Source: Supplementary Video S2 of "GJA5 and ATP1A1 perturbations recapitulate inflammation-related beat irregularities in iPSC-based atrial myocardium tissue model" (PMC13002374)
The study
The authors build small 3D heart tissues from human induced pluripotent stem cells (three donor lines), mixing atrial-like cardiomyocytes, cardiac fibroblasts and, in some conditions, macrophages. The tissues form around two 1 mm silicone pillars in an injection-molded device in a 96-well plate. Macrophages are either left non-activated or activated to the pro-inflammatory M1 type (GM-CSF, then LPS and interferon-gamma), and tissue function is compared.

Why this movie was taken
It is one of the brightfield recordings used to assess tissue contraction, which the authors analyse with motion-tracking software (MUSCLEMOTION). One tissue spans two pillars, apparently the two bright rectangles. There is no fluorescent marker; colour and tint come from the camera and illumination and report nothing. No caption is given: the tissue is probably one with activated M1 macrophages, but condition and donor line are not stated. Methods give 100 frames per second for contraction videos at 37 °C; whether this file plays at that rate is unknown. No clock or scale bar is visible in the first and last frames.

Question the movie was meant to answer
How does the tissue move over time, and what are the timing and size of its contractions?

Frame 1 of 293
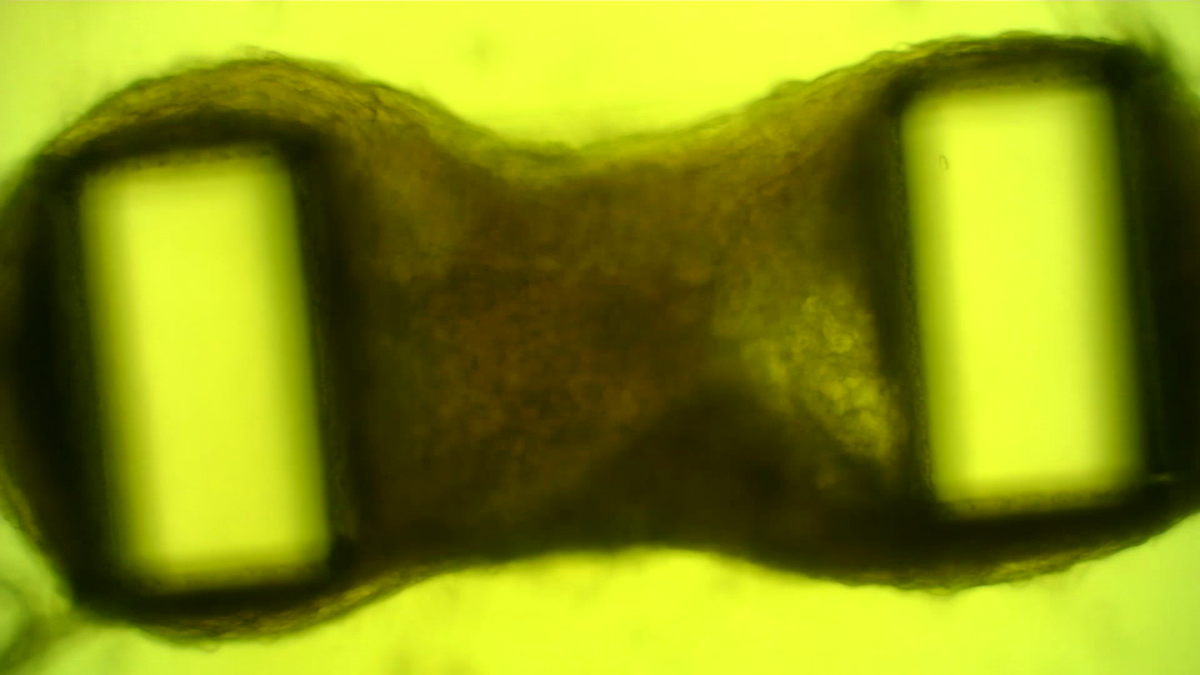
This engineered heart tissue is a band of iPSC-derived atrial-like cardiomyocytes and cardiac fibroblasts, possibly with M1 macrophages, that has compacted around two silicone pillars. Its waisted outline, wide at the pillars and narrow between them, records sustained tension: the cells, probably the fibroblasts above all, have pulled the matrix inward while the pillars held the ends apart. The midbody transmits little light because cells and matrix are thick there. A thinner patch beside one pillar lets more through, so cell mass is uneven and force may not be carried evenly across the band.

In cardiomyocytes generally, an action potential opens L-type calcium channels, calcium release from the sarcoplasmic reticulum follows, and sarcomeres shorten; gap junctions spread excitation so the tissue beats as one. SERCA and the sodium-calcium exchanger then clear calcium, and the stretched matrix and pillars help restore length. Inflammatory macrophages could alter this through cytokines such as IL-1β, IL-6 and TNF, which in other cardiac preparations disturb calcium handling and coupling.

The recording asks how regularly, how far and how fast this tissue shortens. It is intact and anchored at both pillars now, but one frame cannot show whether it is at rest or mid-beat, nor can unlabelled brightfield distinguish the cell types.

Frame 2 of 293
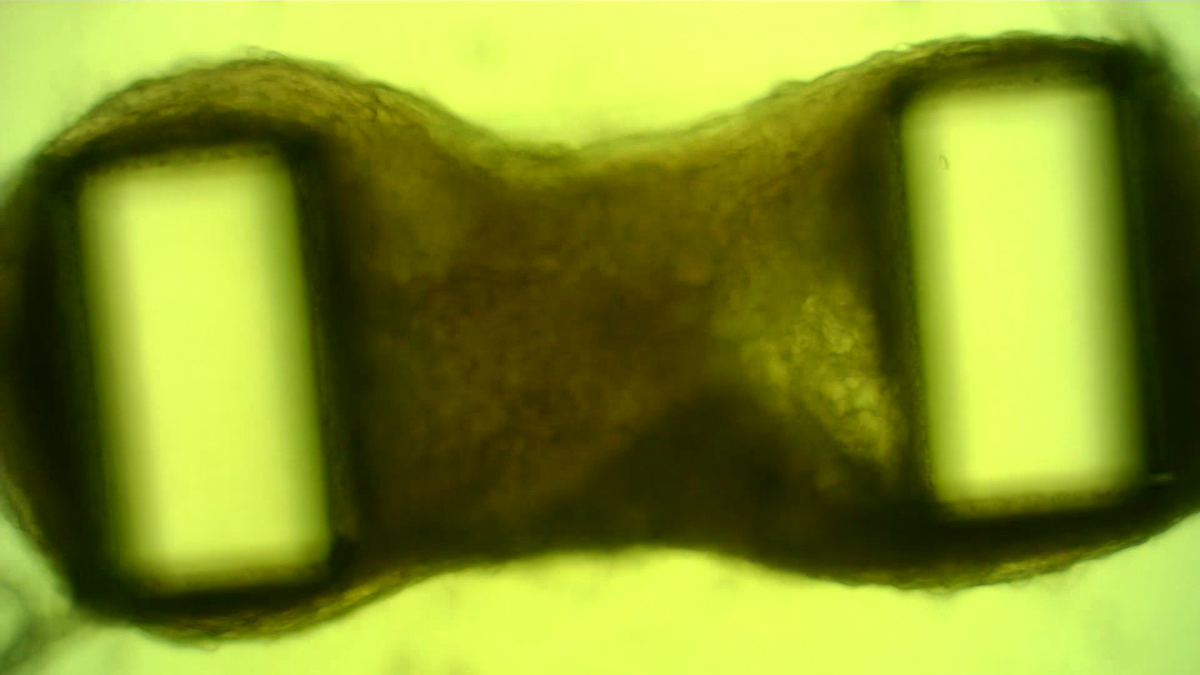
The tissue does not visibly shorten or relax across this single frame step: its outer margins, the narrow midbody and the thin patch beside the pillar keep their positions, and neither pillar is drawn inward. The overall brightening is a camera or lighting change, not thinning of the tissue.

If the file keeps the 100 frames per second given in the methods, only about 10 ms have passed. Engineered cardiac tissues generally take on the order of a hundred milliseconds or more to reach peak shortening, because calcium must be released, bind troponin and drive many cross-bridge cycles against an elastic load. The cardiomyocytes are therefore probably between beats, with cytosolic calcium low and the band held by passive matrix and fibroblast tension. The very start of a twitch, or a turning point at peak shortening, could look just as still over so short a step, so this pair does not yet settle which phase the tissue is in.

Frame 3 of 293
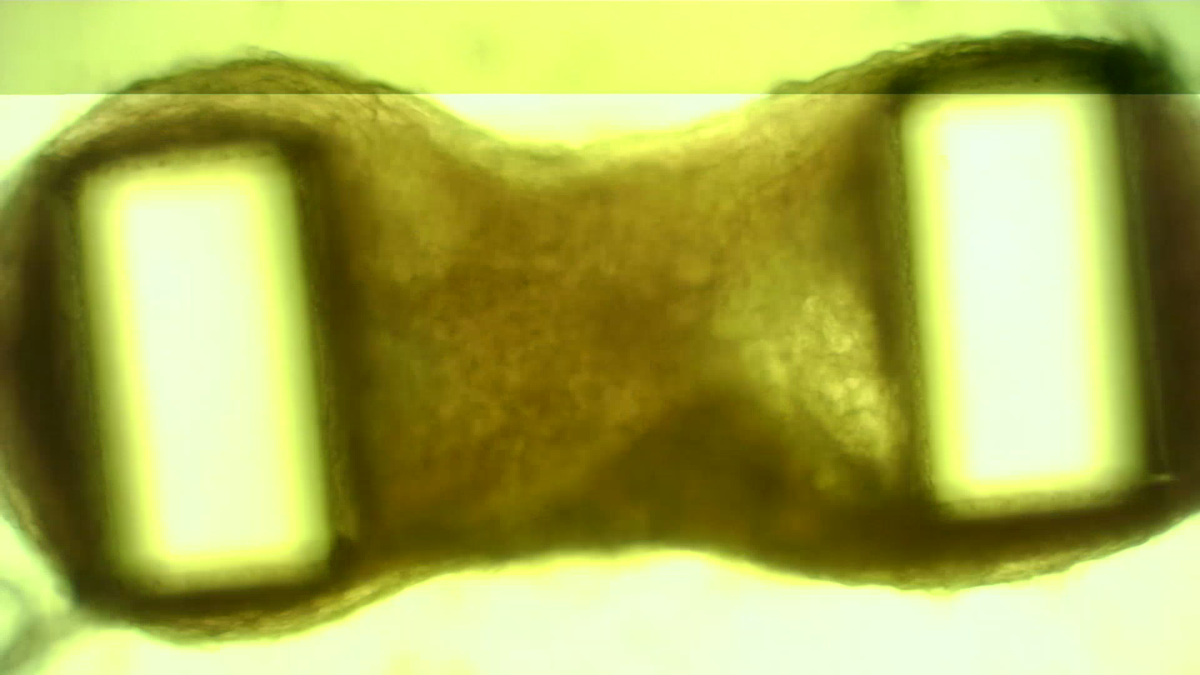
The tissue still holds its length: its margins, the waist and the cell-textured thin patch beside the pillar stay in place, and neither pillar is pulled inward. The abrupt brightening below a straight line is a mid-frame exposure step, which could pass for contraction in an analysis based on pixel differences.

With two still steps in a row, about 20 ms if the file plays at 100 frames per second, the cardiomyocytes are more likely in diastole than in the fast rise of a twitch, although a slow onset or a plateau near peak shortening remains possible. At rest, most myosin heads would be kept off actin by troponin and tropomyosin, leaving matrix and fibroblast tension to balance the pillars.

The extra light also shows the midbody to be granular and densely packed, with an especially opaque wedge bordering the thin patch. This supports the earlier reading of uneven tissue thickness, which could make strain uneven once the tissue beats.

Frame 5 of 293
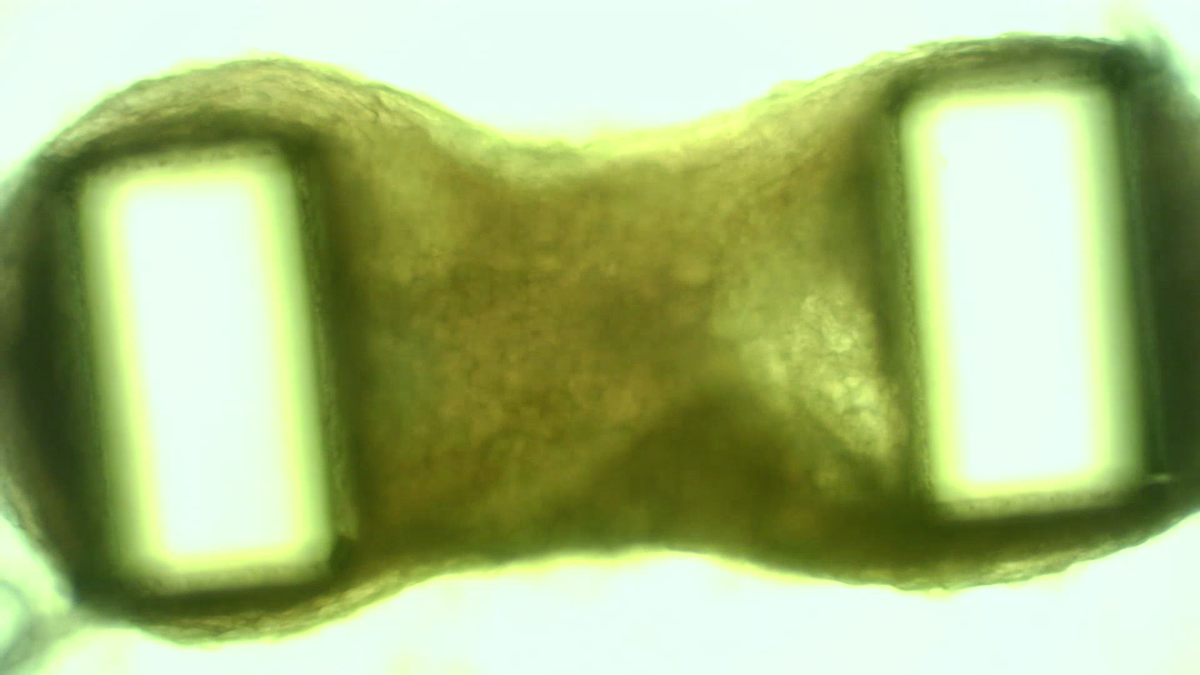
The tissue begins to contract in this interval. It is still relaxed at frame 3, but by frame 5 the thin patch and midbody have covered most of the distance to their shortened position, the waist is starting to widen, and the pillars are being drawn toward each other. The shift is very small, well under one per cent of the tissue's length, and it coincides with the camera's exposure jump, which is much more conspicuous but moves nothing.

A movement that involves the thin patch, midbody and waist within a frame or two of one another is what a coupled cardiac tissue should produce: action potentials spread through gap junctions, calcium is released almost together across the band, and sarcomeres shorten against the pillars. The diastole inferred from the first frames has therefore ended. Nothing here shows whether a spontaneous pacemaker depolarisation or an external stimulus started this beat, and the exposure change makes its exact onset and size uncertain.

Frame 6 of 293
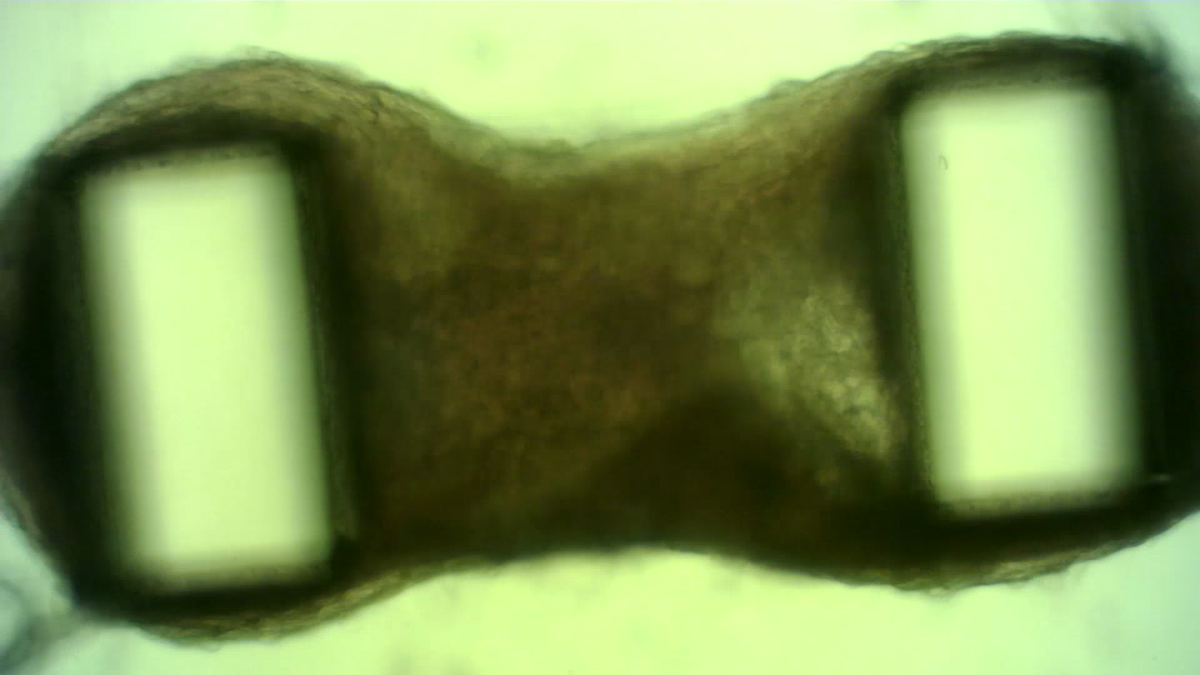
The tissue reaches the peak of this first contraction. The waist and both pillars complete their inward or outward shift: the pillars lean slightly toward each other, the fringed margin of the waist bulges outward, and the cell clusters in the thin patch sit close to their most displaced position. The whole field, including the cell-free pillars, also dims, which is the camera and not thickening of the tissue.

Shortening along the band with widening at the waist is what a nearly constant volume of contracting tissue should do, and it separates a beat from a brightness change. The displacement is small because the pillars and the compacted matrix resist the cardiomyocytes, so much of their work probably goes into tension rather than shortening.

The lower exposure also restores the wispy layer at the waist and the lined rim around the pillars. These are probably fibroblasts and matrix drawn along tension lines, although brightfield cannot identify the cells. Their stiffness would help set how far each beat can shorten the band.

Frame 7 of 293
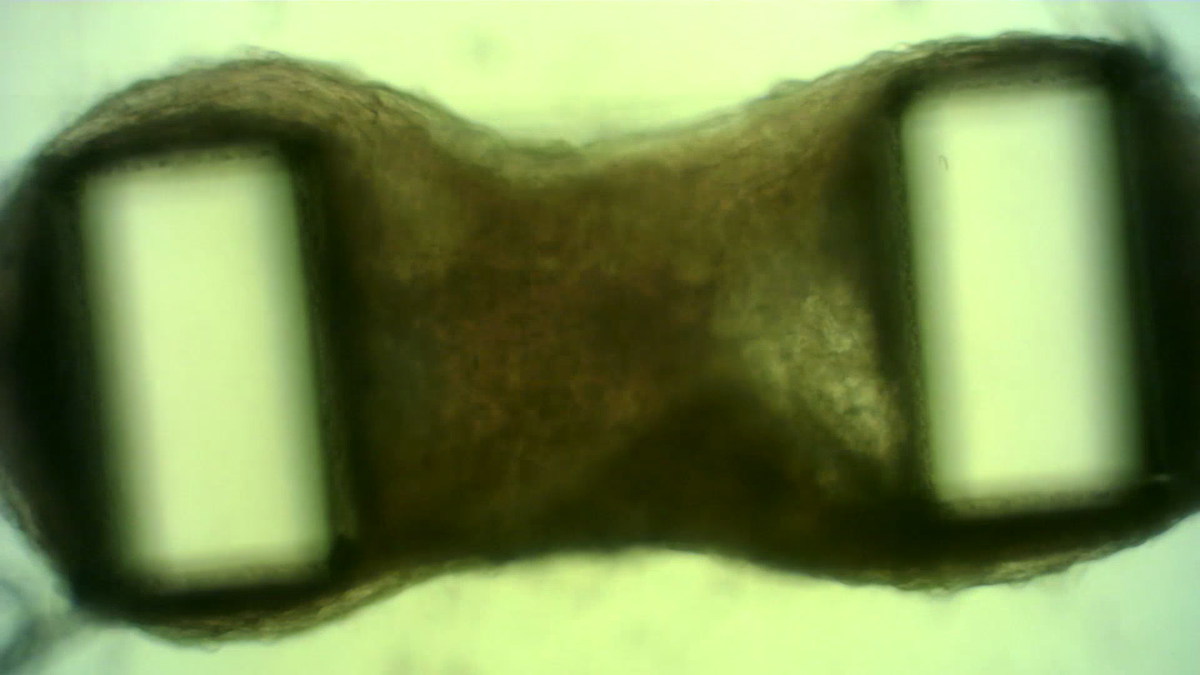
The tissue is at or just past the top of its first beat. The pillars remain drawn slightly together and the waist slightly widened, with the thin patch and midbody giving back only a little of their displacement compared with frame 6. The tint of the field shifts as well, also inside the cell-free pillar, but that does not alter where the tissue lies.

Such a brief top, lasting only a frame or two, marks the balance point of a twitch. Cross-bridges are still attached, while SERCA and the sodium-calcium exchanger are probably already lowering cytosolic calcium, and the bent pillars and stretched matrix are ready to pull the band back. Because the pillars do move, if only a little, the beat is not fully isometric: the cardiomyocytes bend their anchors as well as straining the tissue between them.

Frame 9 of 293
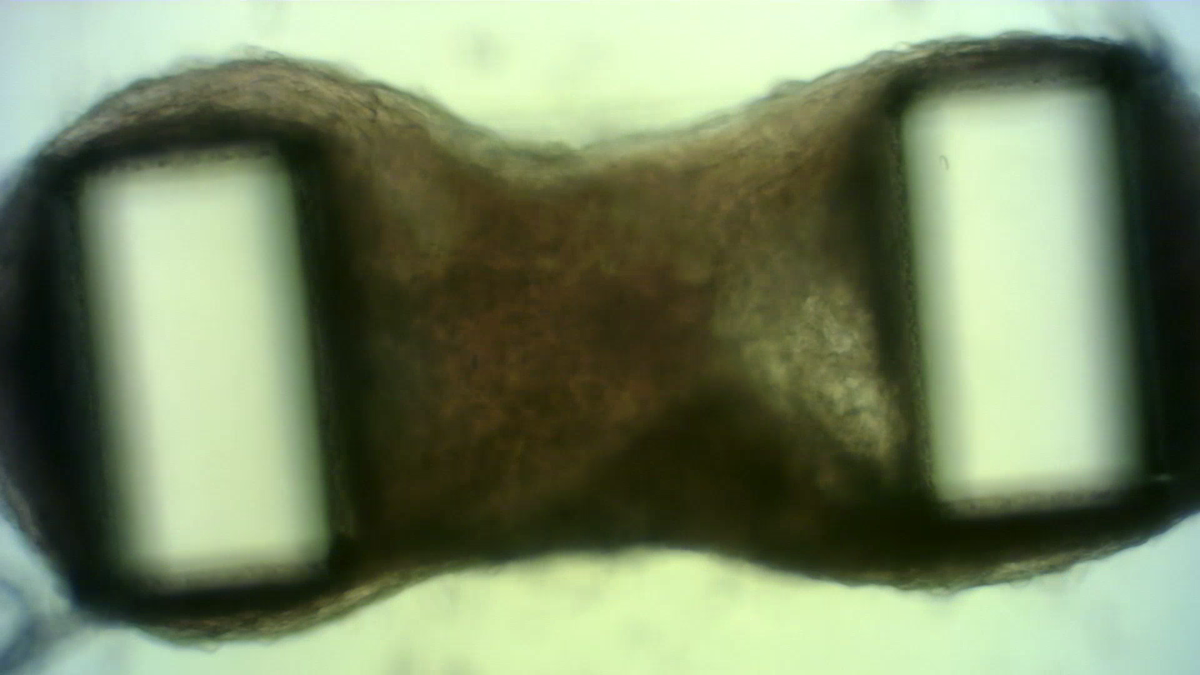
The tissue relaxes. Between frames 7 and 9 the pillars spring apart, the bulged margin of the waist sinks back and the cell clusters in the thin patch return most of the way to their resting place. The fading tint is the camera's colour balance and is shared by the cell-free pillars.

Relaxation in cardiac muscle generally needs calcium to be pumped back into the sarcoplasmic reticulum by SERCA and out of the cell by the sodium-calcium exchanger, so that troponin and tropomyosin block the thin filament again and cross-bridges detach. The elastic pillars and matrix then restore length. Here this takes only a few frames and is nearly complete, so this beat gives no sign of lasting contracture. The midbody moves back with the rest of the band, so the whole tissue takes part and not only one end.

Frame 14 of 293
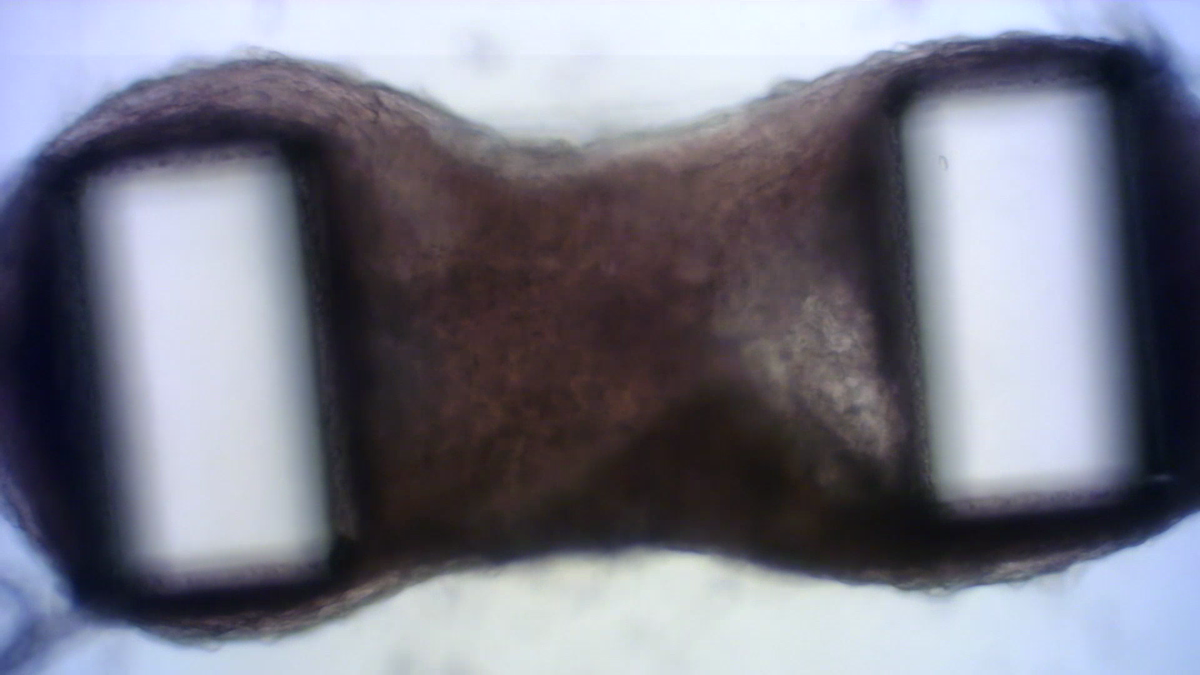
The tissue rests briefly and then beats again. It stays at its relaxed length through about frame 11, shortens over the next two frames and is at peak contraction at frame 14. With the exposure now steadier, the shortening can be sized: the gap between the pillars closes by about half a per cent while the waist widens by about one per cent. Both pillars, the waist and the thin patch turn at the same time to within a frame, so the cardiomyocytes contract as a coupled unit.

The two peaks lie only about seven to eight frames apart. At the 100 frames per second given in the methods that would be about 13 beats per second, whereas atrial-like engineered heart tissues from human iPSCs have been reported beating at about 2 to 3 per second, with a time to peak of about 80 ms when paced at 3 Hz (PMC6294072). The file therefore probably does not keep that frame rate, and the beat can be timed safely only in frames.

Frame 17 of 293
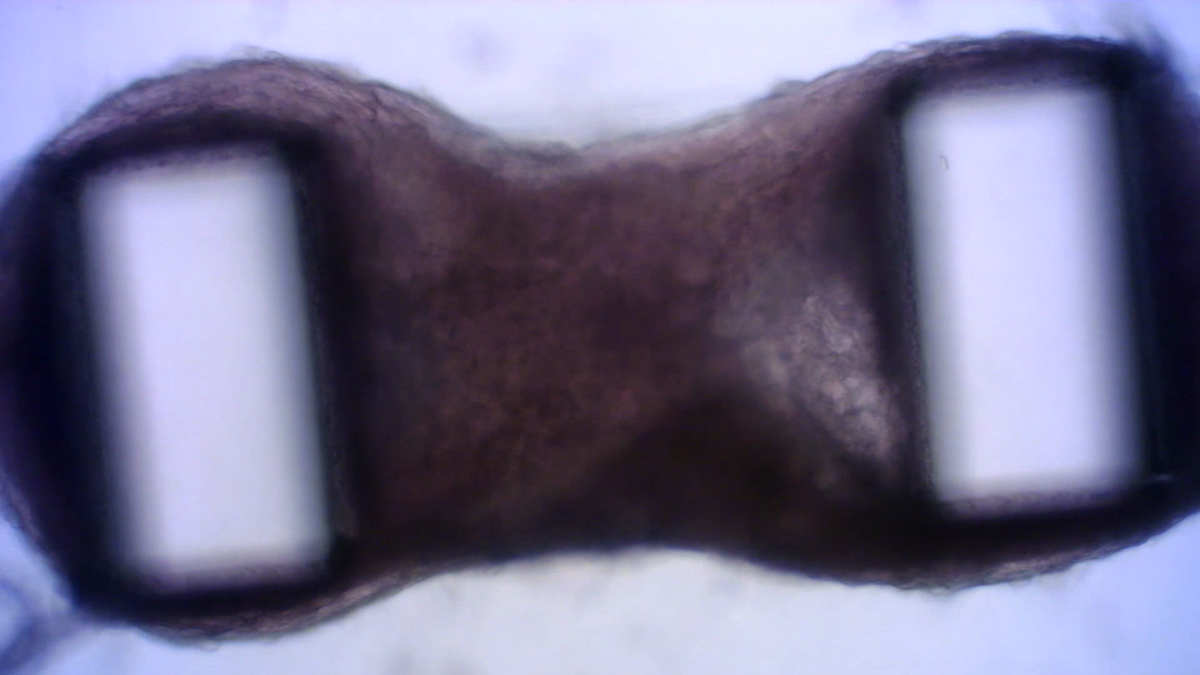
The tissue relaxes from its second beat. From frame 14 to frame 17 the pillars move apart again, the fringed notch at the waist settles inward, and the thin patch slides back, leaving the band close to its resting length. The tint shift across the cell-free pillars is separate from this and is due to the camera.

The waist is a good place to follow the beat, because a band of nearly constant volume must widen as it shortens and narrow as it lengthens, and its margin moves further than either pillar. The fall takes a little longer than the rise did, as is usual in heart muscle, where calcium removal and cross-bridge detachment are slower than calcium release. Recoil of the pillars and matrix probably does the mechanical work of re-lengthening.

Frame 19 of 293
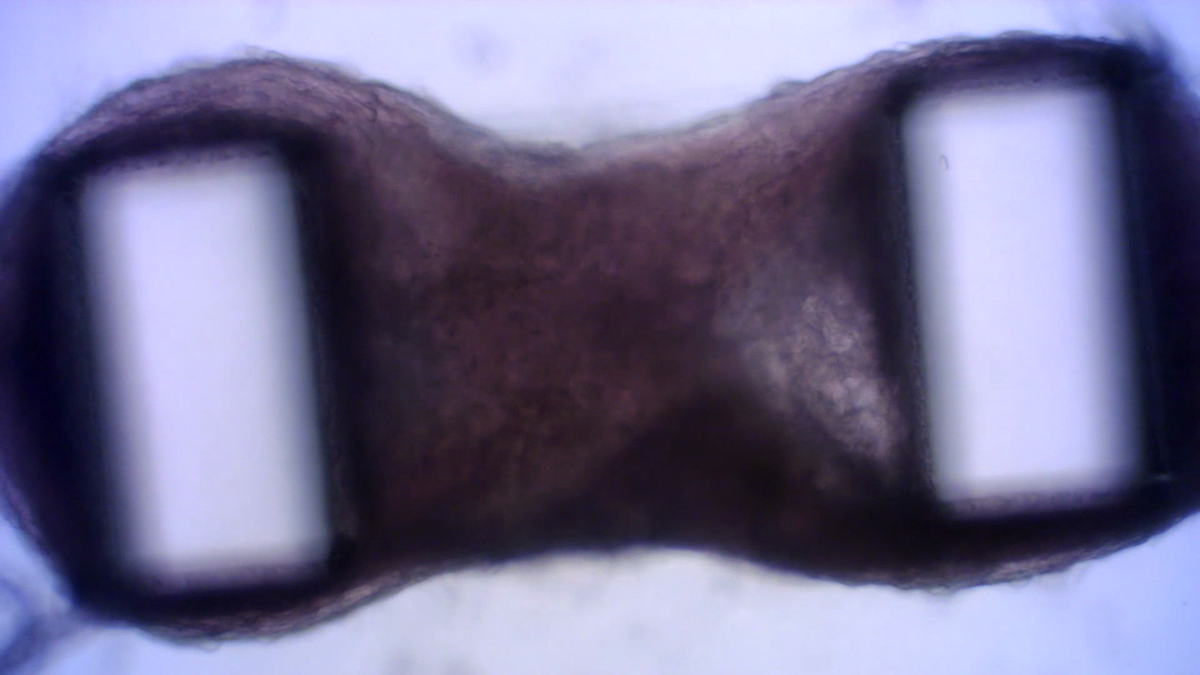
The tissue is between beats. Over frames 17 to 19 the last part of relaxation finishes: the waist and the thin patch settle slightly further toward their resting positions and the pillars stand at nearly their widest spacing. Changes in tint and in the grain of the midbody come from the camera.

This is the true diastole of the tissue and it is short, only two or three frames in a cycle of about eight. In this interval cytosolic calcium is probably low, troponin and tropomyosin keep most cross-bridges off, and passive tension in matrix and fibroblasts balances the pillars. The briefness matters physiologically: a tissue that beats this quickly compared with the length of its own twitch leaves little time for calcium to be reloaded and for the muscle to lengthen, so at faster rates each beat could become weaker or relaxation incomplete. Neither is visible yet.

